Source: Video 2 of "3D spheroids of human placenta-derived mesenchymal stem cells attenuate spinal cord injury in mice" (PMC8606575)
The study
The authors isolate mesenchymal stem cells from human full-term placenta, grow them either as a conventional flat layer (2D) or in material-free three-dimensional culture (3D, hanging-drop method), and compare the two in vitro and after transplantation into mice with spinal cord injury.

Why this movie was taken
It is part of the basic description of the 3D culture. It shows human placental mesenchymal stem cells alone, in a single fluorescence panel on a black background; a companion movie is in brightfield. The supplement calls it immunofluorescence, but the green is most likely GFP, which the authors introduced with a lentivirus to label the cells; this is not stated for the movie. The hanging-drop protocol used 20,000 cells per drop in medium with 10% serum; whether this exact set-up was filmed is not stated. A clock is printed top left, running from 0h00m to 20h30m over 42 frames, so about 30 min per frame. Scale bar 500 µm.

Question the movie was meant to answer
How do the arrangement and overall shape of the cells change, if at all, over time in 3D culture?

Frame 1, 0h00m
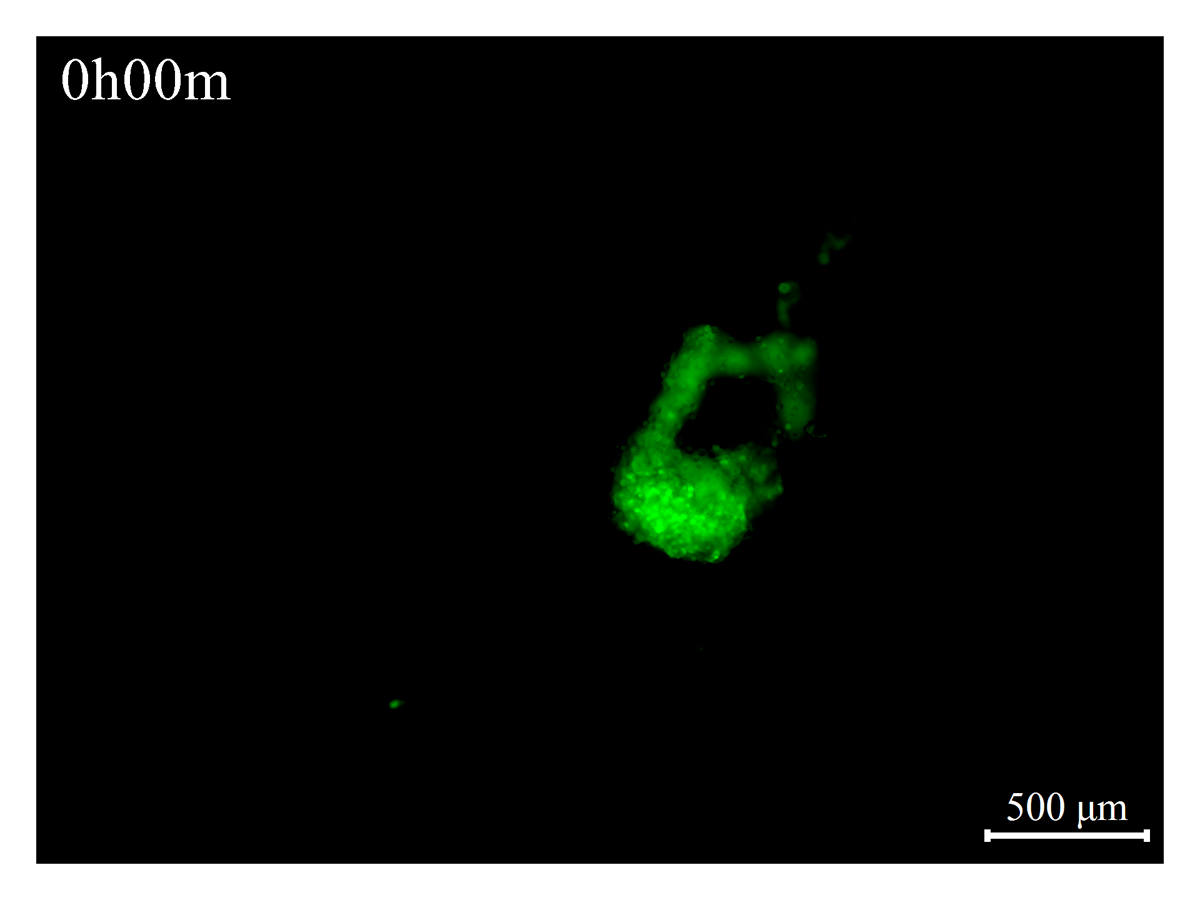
Placental mesenchymal stem cells are anchorage-dependent: on flat plastic they spread on integrin adhesions and pull against a stiff surface. Without a substrate, as in a hanging drop, they settle together and can hold only one another and the matrix they secrete. In other mesenchymal stem cell aggregates, integrin-matrix links form a loose cluster first, cadherin contacts then tighten it, and blocking Rho/ROCK contractility disturbs the process (PMC11954588). The movie tests whether these cells reorganise in this way over about 20 hours. The signal, most likely lentiviral GFP filling the cytoplasm, shows labelled cells and roughly how deeply they are stacked, but not adhesion or tension directly.

At clock zero the cells are already a cohesive but irregular aggregate, so assembly probably began before filming. Most sit in a dense mass roughly 400 µm across, where many small, rounded cells are still distinguishable and the stronger signal suggests deeper stacking. From it a multicellular arm about 100 µm thick bends around a dark gap, almost closing a ring. The companion brightfield movie of the same aggregate shows the ring essentially closed, single rounded cells without detectable GFP inside the gap and in a carpet around the mass, and the trailing spots as labelled cells in a ragged multicellular strand. Dark therefore does not mean cell-free. The arm's blur suggests that it lies at another height, so its dimmer signal need not mean weaker expression. Whether the cells are pulling on each other cannot be judged from one frame; if they are, the arm should shorten and the gap close.

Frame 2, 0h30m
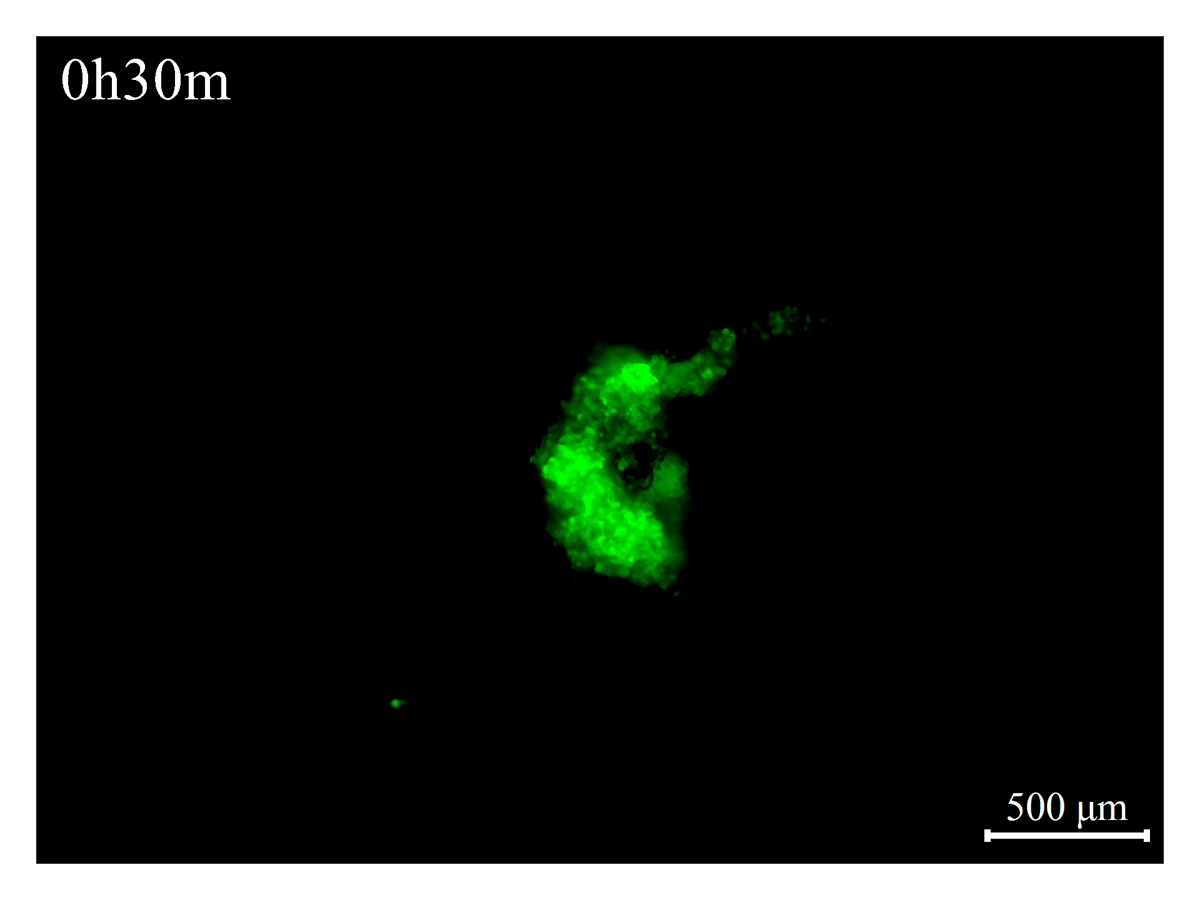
The aggregate reorganises sharply within half an hour, as a linked but still pliable body of cells. The thin arm has become a broad band about 200 µm wide, merging with the main mass, and the gap has narrowed from roughly 300 µm to a pocket near 100 µm across, if it is the same gap. The arm's far end no longer curls back around it; instead a short labelled stalk projects, with scattered labelled cells beyond. In the companion brightfield movie these scattered cells lie in a continuous multicellular strand, so the stalk is longer than GFP shows.

The aggregate also shifts by roughly 200 µm while the outlying labelled cell, which belongs to a ragged cell clump in brightfield, stays put, so this is not simply stage drift; the aggregate probably slides or turns as a unit. Passive settling and folding in liquid could explain much of this speed, with cell adhesion holding the folded parts together. Actomyosin pulling may contribute, but the main body remains about 750 µm long, so contraction is not yet shown. The stronger signal fits deeper stacking or better focus rather than new GFP, and the mass also becomes somewhat more opaque in brightfield, which favours stacking.

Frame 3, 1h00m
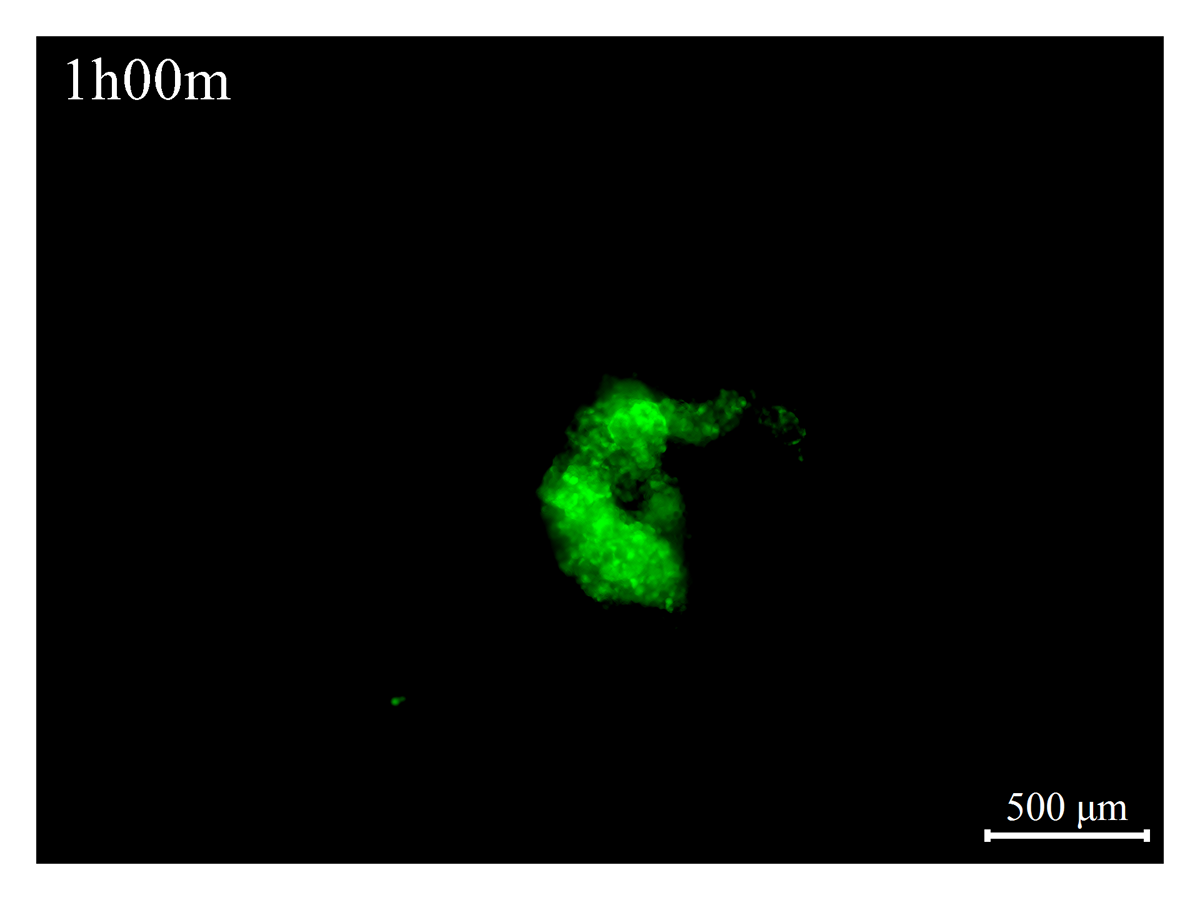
The main mass now holds its shape far better, while the thin stalk still bends easily. The body slides by roughly 90 µm relative to the stationary outlying clump, with little internal rearrangement, which supports its moving as a linked unit. Displacement grows along the stalk to about 200 µm at its labelled tip and nearly 300 µm in the scattered labelled cells beyond, so this extension swings as if hinged at its base. Settling or fluid flow explains that better than crawling. The outermost labelled cells follow across a dark stretch because cells join them to the stalk: the companion brightfield movie shows one continuous strand there, whose cells lack detectable GFP.

The knob at the labelled stalk's tip now lies in line with it rather than standing apart. The pocket is slightly smaller and dim signal covers more of its interior, consistent with cells closing in, although tilt or focus could contribute. The body shortens by only about 5%, too little to establish actomyosin-driven compaction. Cell-cell adhesion probably maintains cohesion while contraction, if under way, remains slow.

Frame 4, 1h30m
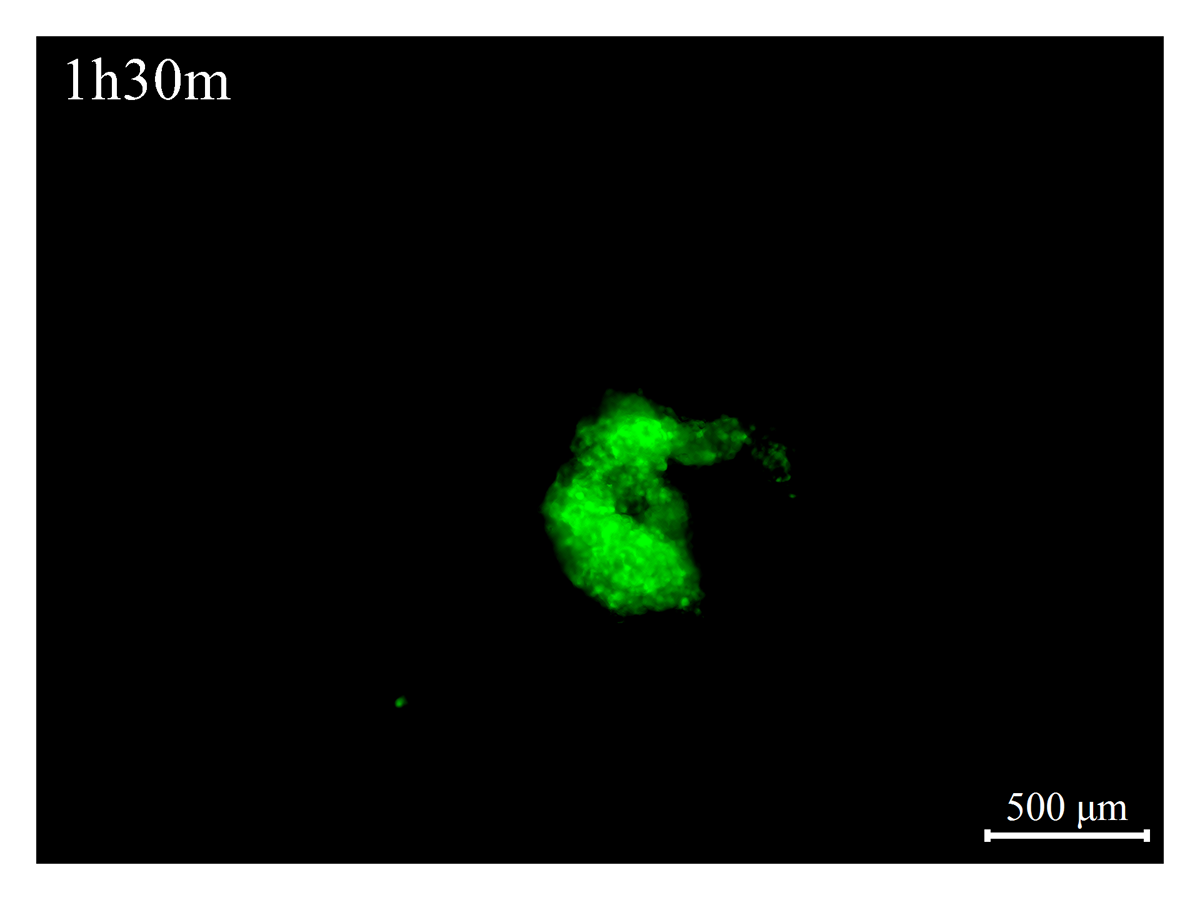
The aggregate begins to round up, by changing shape more than by packing more tightly. Its upper end advances about 40 µm towards the lower end, which barely shifts, so the body now shortens rather than just sliding. Its height falls another 5% or so while it widens, so the labelled area does not shrink. Continued shortening strengthens the case for tissue-scale rounding, in which adhesion favours more cell-cell contact and cortical actomyosin resists exposed surface, although tilt or settling could also produce this change.

The lower margin becomes more convex, and the pocket narrows to about 80 µm as cells cover more of its floor. Single cells look less distinct, which fits tighter contacts but equally a focus change. The stalk swings further downward, with its labelled part still about 240 µm long, so it is not yet being drawn in. The labelled cells beyond travel with it because they sit in its tip, which the companion brightfield movie shows as a continuous strand bending downward; their bunching is change within the stalk rather than separate cells gathering.

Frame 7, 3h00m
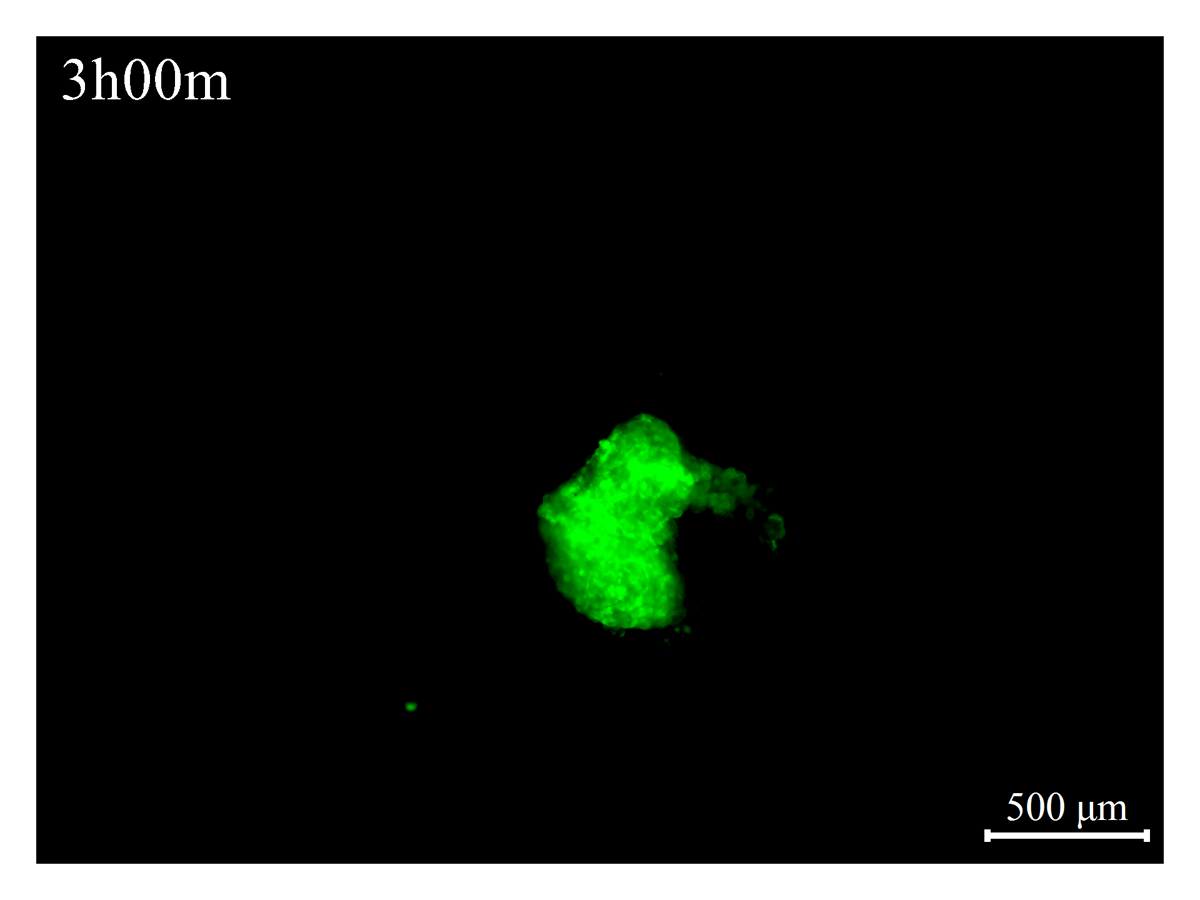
The aggregate closes its internal pocket and packs more tightly. The gap fills with dim signal first, is covered within about an hour and stays covered, as cells from its sides meet or fold over it; whether it has closed through the full depth is unknown. The thinner tissue beside it merges with the main mass and that flank draws inward. The body is now about 5% shorter and the labelled area slightly smaller. The companion brightfield movie makes the compaction clearer: since 1h30m the whole silhouette loses roughly 7% of its area and the fraction of light passing through it drops from about 22% to 18%, as expected if cells pack or stack more deeply. Adhesion and slow actomyosin contraction could drive this, though the force is not seen. The overall GFP brightening fluctuates, so it is weak evidence by itself.

The opposite flank straightens between two corners, suggesting surface tension across linked cells. The labelled cells at the stalk's tip change from a string over 200 µm long into a ring-like group about 100 µm long. In brightfield that tip is a continuous club of cells, so this is reorganisation inside the stalk, not separate cells assembling. The stalk persists, barely shorter, and the whole remains bean-shaped.

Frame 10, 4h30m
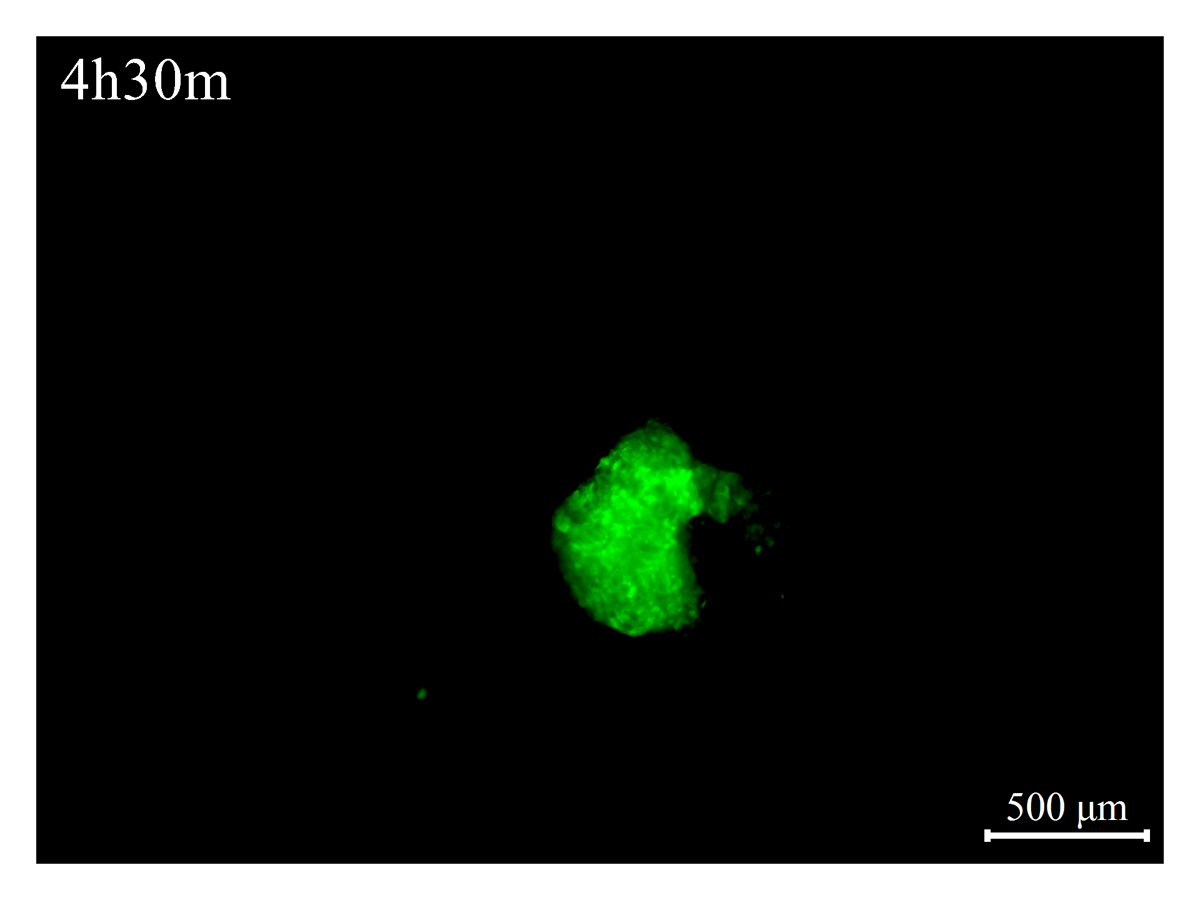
The aggregate now smooths its outline and takes in its stalk, while compaction slows. The main body remains about 650 µm long and the whole silhouette in the companion brightfield movie shrinks by only 1-2%, although the mass grows slightly more opaque, so packing may continue in depth. Over the whole interval, the sharp corners on the convex flank blunt, the straight edge between them bows slightly outward and the lower margin curves more evenly. This fits adhesion and cortical actomyosin reducing exposed surface as surface cells shift locally, although a small tilt could contribute.

The labelled part of the stalk shortens from roughly 220 to 180 µm, and the labelled cells beyond it come about 70 µm nearer the body. In brightfield the stalk also becomes a shorter, thicker and smoother club, so its cells are probably drawing together rather than merely bending. The labelled ring breaks into separate small spots by 4h00m, but the tissue around them stays continuous: a few GFP-bearing cells shift among neighbours without detectable GFP. Low expression or untransduced cells could explain those dark neighbours; GFP cannot tell. The concavity beneath the stalk persists.

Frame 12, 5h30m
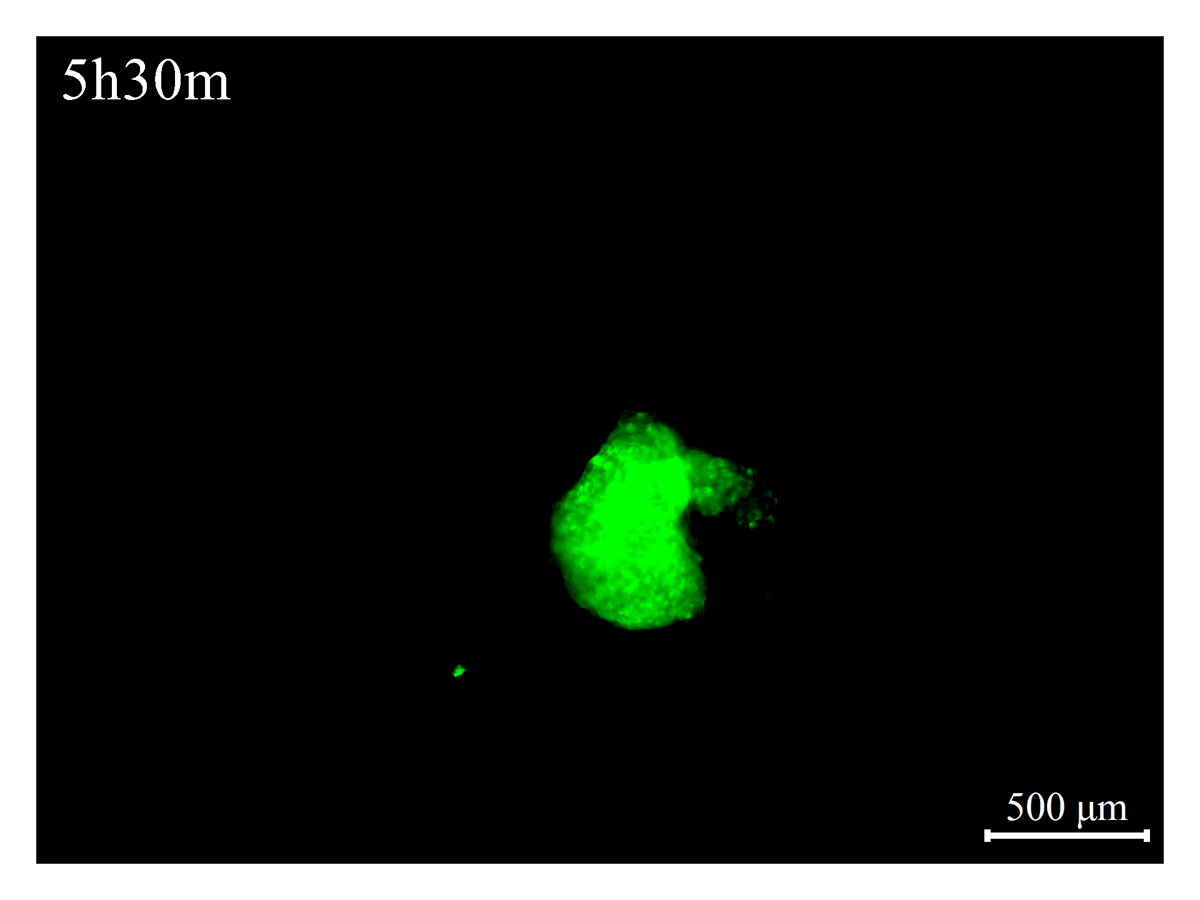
The aggregate keeps smoothing its surface with little further shrinkage. It is still about 650 µm long and no narrower, while the corner on its convex flank becomes a broader curve and the small bumps along its lower margin blend into an even edge. In the companion brightfield movie those bumps are small cell clumps that had attached there and are now flattening into the margin, so part of this smoothing is uptake of late-joining cells. Surface cells are probably gaining neighbours and flattening under cortical tension. The stalk has not clearly shortened further.

The labelled cells at the stalk's end appear grouped again beside its brighter part. They lie inside a continuous stalk in brightfield, so neither their separation at 4h30m nor this regrouping was loss or recapture of cells.

The outlying labelled cell jumps about 130 µm by 5h00m, then stops. It sits in a clump roughly 110 µm across that has been pulling itself from a ragged cluster into a compact one, a small version of the same rounding. Nearby specks do not move with it, so general flow is unlikely; sliding or rolling along the drop's surface, or a fine tether, could explain the jump. The sudden brightening of the core is too fast for new GFP alone; exposure or focus could cause it, so it does not demonstrate denser packing.

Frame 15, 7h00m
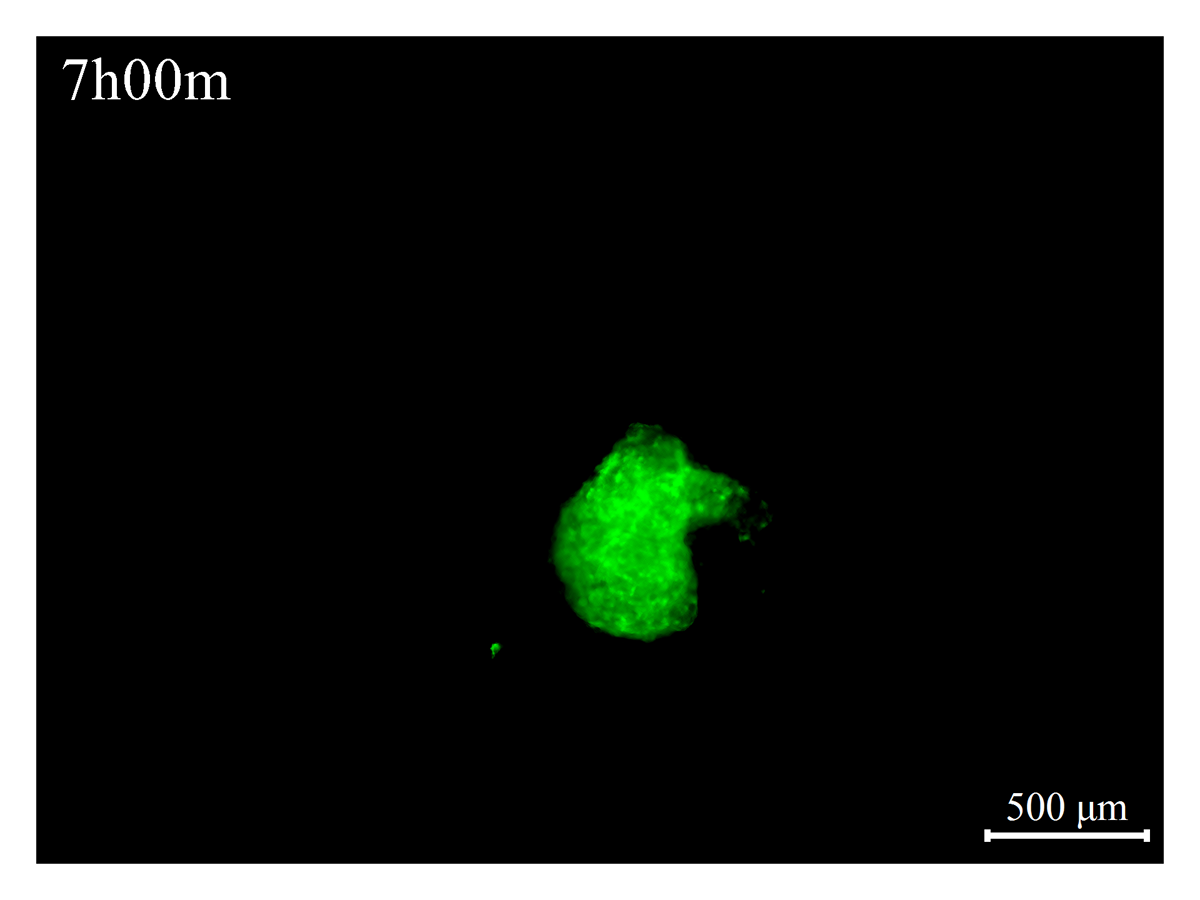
The aggregate smooths its concave side as its early compaction tails off. The lower lobe's inner margin steadily draws in and loses its bumps, so the labelled body narrows by a few per cent while its length hardly changes. The companion brightfield silhouette shrinks only about 1% in this interval, so most of this is local reshaping, including the flattening of a small clump into the lobe's corner. Over the longer span from 1h30m, however, that silhouette has lost about a tenth of its area and the light passing through it has fallen by a third, which fits cells packing or stacking more deeply. Actomyosin pulling through linked cells could produce this, though it is not seen directly.

The stalk is becoming a tapered outgrowth of the body: its underside loses its bulge, and its sharp junction with the body fills into a smooth curve. This probably reflects cells rearranging to gain neighbours at the notch, where surface tension favours filling. The stalk barely shortens. Its labelled cells still look separate at the end, but brightfield shows a smooth, continuous tip around them.

The core dims progressively in GFP while it does not become more transparent, so GFP strength still cannot report packing. The outlying clump jumps another 120 µm or so by 6h30m, again faster than typical crawling and without its neighbours.

